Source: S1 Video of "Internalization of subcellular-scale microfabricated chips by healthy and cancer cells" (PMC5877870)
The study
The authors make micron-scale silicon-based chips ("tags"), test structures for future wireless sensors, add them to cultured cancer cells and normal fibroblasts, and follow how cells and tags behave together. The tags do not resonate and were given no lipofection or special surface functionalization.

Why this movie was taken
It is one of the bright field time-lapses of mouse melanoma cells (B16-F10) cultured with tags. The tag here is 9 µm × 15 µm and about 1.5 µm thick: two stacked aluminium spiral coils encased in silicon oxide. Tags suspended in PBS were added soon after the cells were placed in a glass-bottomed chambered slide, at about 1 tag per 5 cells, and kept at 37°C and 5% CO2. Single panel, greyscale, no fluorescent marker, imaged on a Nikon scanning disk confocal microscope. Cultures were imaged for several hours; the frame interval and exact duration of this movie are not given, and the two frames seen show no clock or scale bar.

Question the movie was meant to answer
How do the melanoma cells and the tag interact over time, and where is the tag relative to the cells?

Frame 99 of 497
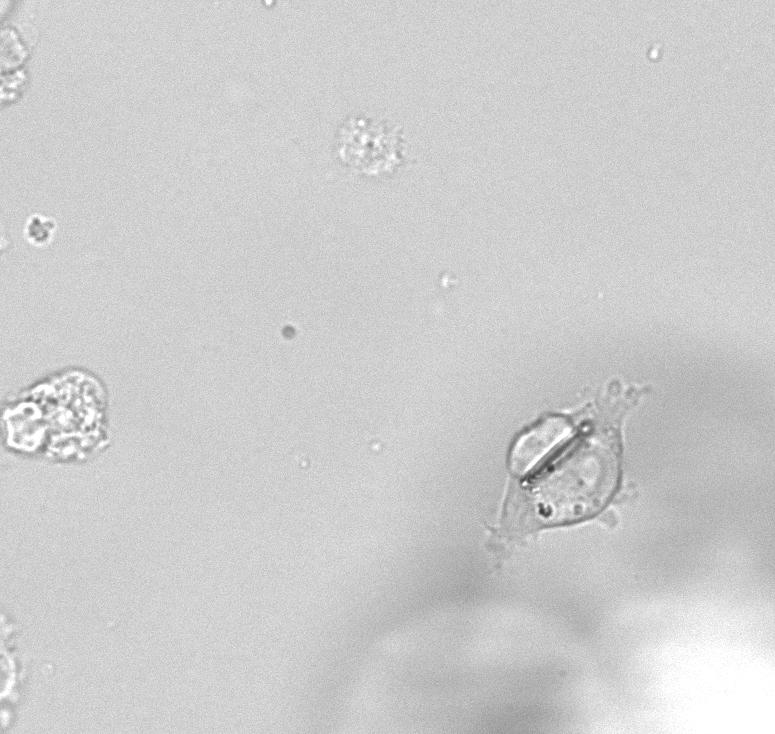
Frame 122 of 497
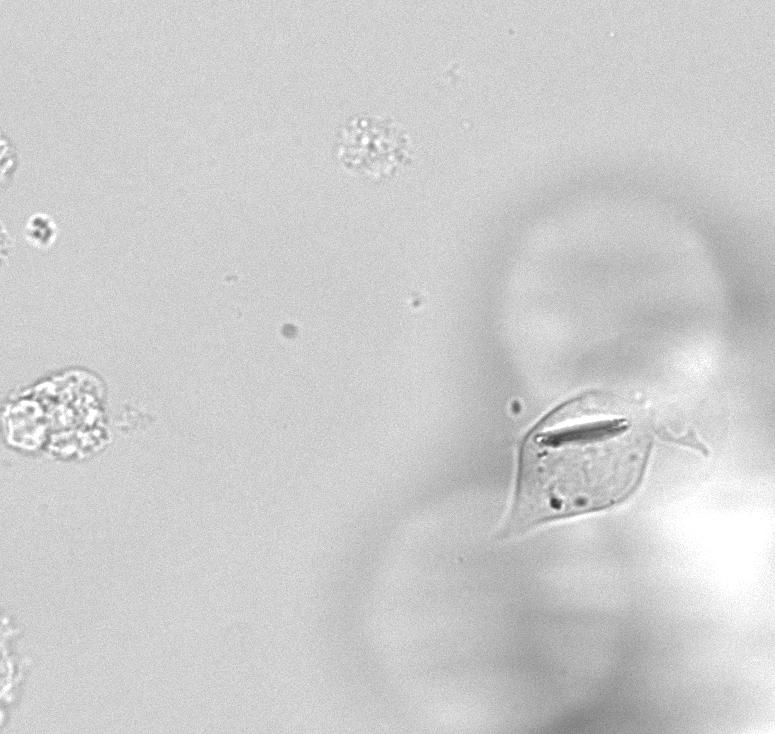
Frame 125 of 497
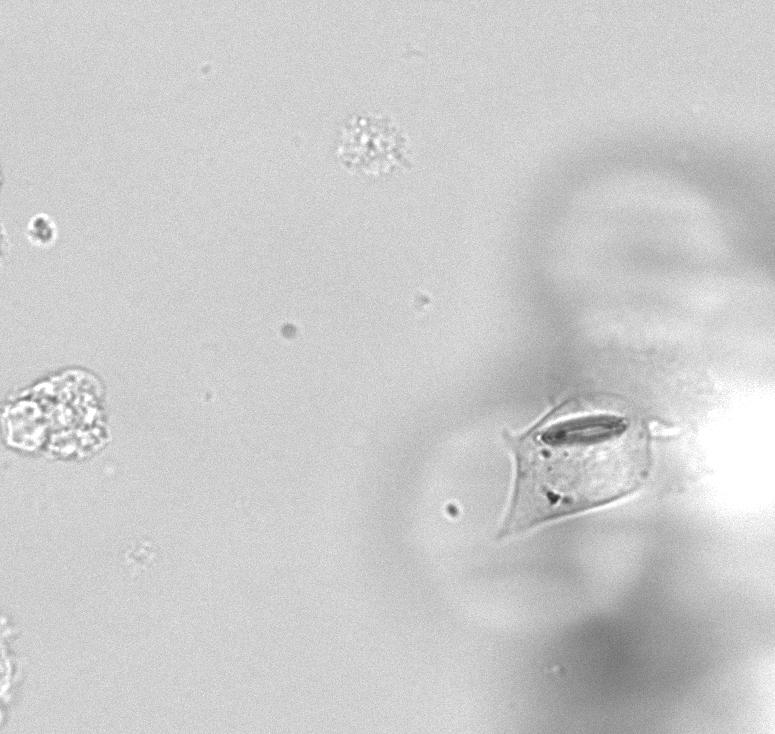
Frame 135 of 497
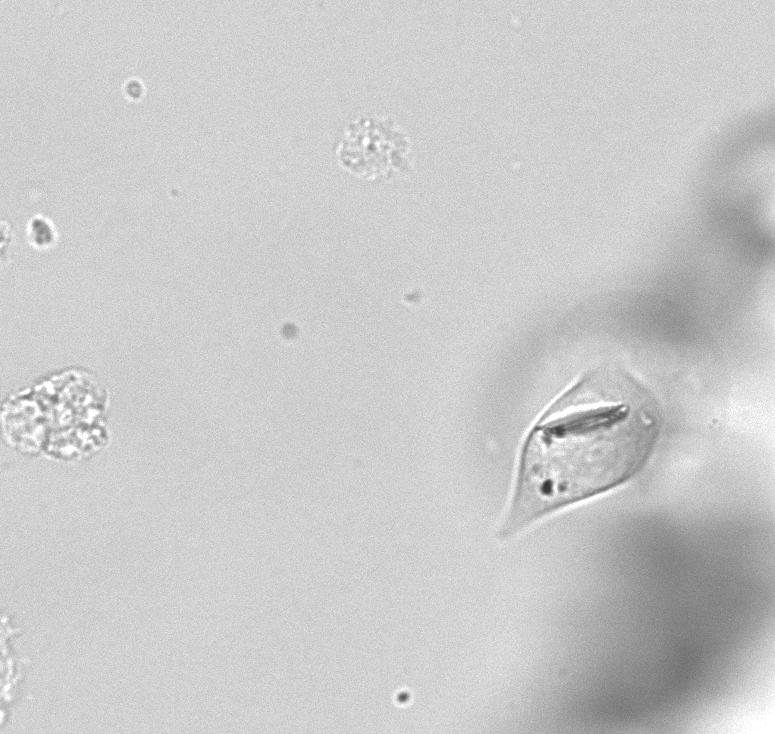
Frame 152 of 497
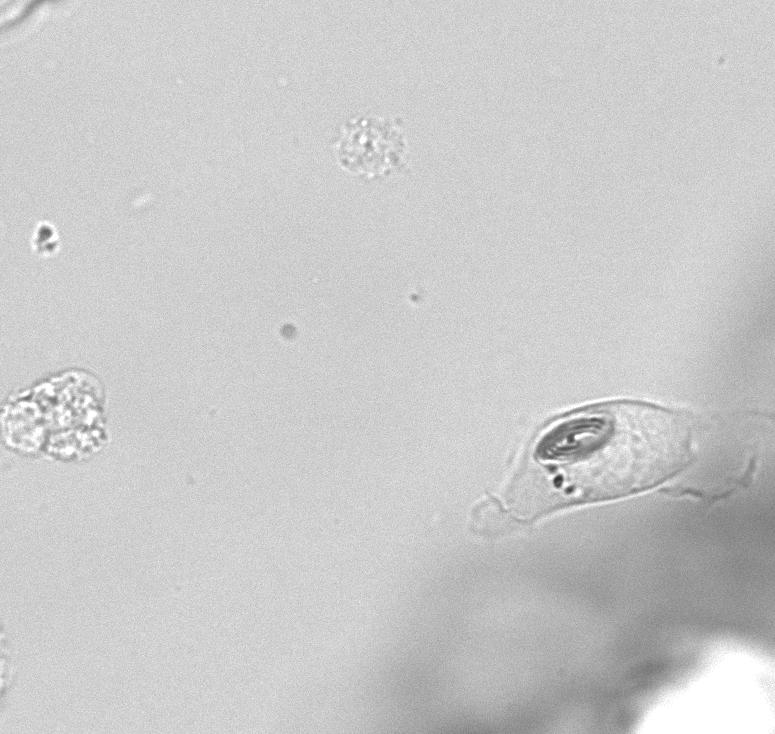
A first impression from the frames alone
The tag may be enclosed by a bleb-like lobe rather than a thin phagocytic cup. Seen: at 71-86 the tag forms the cell's outer edge. By 99-100 a clear, rounded, sharply outlined lobe lies beyond it, and by 114-122 this has merged into one smooth cell contour. Both cell ends are blebby and beaded over about the same interval (about 86-114), and much smoother by 122-125. Known: blebs are pressure-driven and can later fill with cytoplasm and rebuild a cortex, whereas classical large-particle uptake uses a thin actin-rich cup. Inference: a burst of contractility may have pushed a bleb past the tag and stabilised it, making bleb-assisted uptake of an object two-thirds the cell's length. Spreading beneath a tag on the upper surface, or a fluid pocket, could look the same.

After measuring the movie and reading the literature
Melanoma cell covers chip, then swells over it
In one filmed event, a melanoma cell taking in a 15-micrometre chip showed a thin edge along the chip's whole free face, which swelled over about seven frames into a lumpy 5-micrometre lobe and then smoothed into the cell outline; the film cannot say whether a bleb or an actin-driven sheet did it.

The decisive tests, labelled actin and fast 3D imaging, cannot be run on this bright-field movie, so what follows is shape and order in one event.

A melanoma cell carries a 15 um chip standing on edge against its side. Through about frame 86 the chip is the cell's border. At frame 87 a dark rim lies parallel to the chip's free face, end to end, about 1 um out; it is present at five of five measured positions with contrast of 49-57 grey levels. It then moves away: 1.9 um at frame 88, 3.6 at 91, 5.3 at 94. The outline is lumpy at 93-95, a rounded cap at 96-101 and part of one cell contour from about 104, near 4.4 um. There is no splice or brightness jump. The lobe is real.

Some measurements weaken a tidy story. The gap dips at frames 89, 95 and 112. Weak edges about 1 um from the chip also pass threshold at two to four of five positions in frames 76-79, and three of five in frame 81, so the rim may have started earlier or the chip's own fringe may mimic it.

Does this favour a bleb over a thin cup? It cannot be decided. A thin full-length rim before the swelling suits a sheet that covers the chip and is then lifted by cytoplasm. But a broad bleb caught early would look alike. Growth took about seven frames, perhaps 4-7 minutes from Fig 2a, which is slow for a single bleb; yet the neighbouring panel prints 01:62, so the units are unsafe. The cell ends are beaded at about 88-112, but blebs and ruffles also occur at 10-52 without enclosure. Material passing above or below the upright chip is also possible in a single plane. In another melanoma cell, a dye-labelled z-series does show cell material on both sides of an upright chip.

None of five other time-lapses shows the sequence clearly. The one usable side view, a colon cell in S9, shows close-fitting wrapping without a lobe, which argues against a general rule. S10 is crowded, and S2, S3 and S6 give no usable side view.

The paper prints this event in Fig 2a, lobe included, but the text read does not describe it. The nearest other opened paper, on small silicon chips in HeLa cells, shows filopodia-like contacts and no lobe in the passages read (PMC7279308). Large-object uptake by non-professional phagocytes is already known (PMC6695441, abstract). What remains is a detailed description of one event, with its mechanism open.

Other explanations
A. Bleb-driven enclosure as first proposed (about 28%). For: bright, sharply outlined, notched lobe at 94-101; lumpy edge and dips; blebby cell ends; later merging. Against: base as wide as the tag from f87, gradual growth over about 7 frames; blebs earlier in the movie enclosed nothing. Several successive blebs, or one slow stable bleb, remain possible. 
B. Cell material passing above or below an upright tag, seen in projection, with true enclosure later or not at all (about 17%). For: single plane, tag standing on edge. Against: sharp lobe edge in the tag's focal plane; tag stays within the outline afterwards, though this does not prove internalization. 
C. Fluid pocket between tag and membrane (about 4%). For: brighter than background at 94-95. Against: granular interior, continuous outer contour. 
D. Optical halo, focus shift or debris (about 1%). For: weak tag-parallel edges at 76-81. Against: the later edge moves 5 um from the tag, with frame-to-frame continuity.

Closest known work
Nearest opened: PMC5877870 (source, opened), which prints the event in Fig 2a; left as new is only the frame-by-frame account of edge, swelling and smoothing, in one event. PMC7279308 (opened, selected passages): HeLa cells taking up 3 x 3 um silicon chips, filopodia-like contacts in fixed images; smaller chips, and no lobe in the passages returned. 
Abstract or opening lines only, not opened: PMC8446022 (intracellular magnetic chips); PMC6695441 (non-professional phagocytosis is common, so uptake itself is ordinary); PMC2991294 (zipper model, variable cup shape); PMC8585483 (myosin-II and actin teeth in macrophage cups, opsonized targets); PMC8253594 and PMC12338549 (melanoma leader blebs or bleb-based migration under confinement). No paper on a bleb-like lobe enclosing a rigid chip was found, in a short search of titles and abstracts.

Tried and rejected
Interior brightness and texture of the lobe against the cell body: contaminated by the tag's diffraction fringe, so refilling with cytoplasm cannot be dated. First edge detector: noisy; replaced by the thresholded one in a check. One script failed. S10 lobes at 150-185 as a repeat: rejected, neighbouring cells overlap the tag. S2 close-up: tag face-on and partly outside the crop. Absolute speed: kept conditional because the figure's time labels are not self-consistent. Earlier claim that the rim refutes a bleb: withdrawn, because an early broad bleb would look the same.

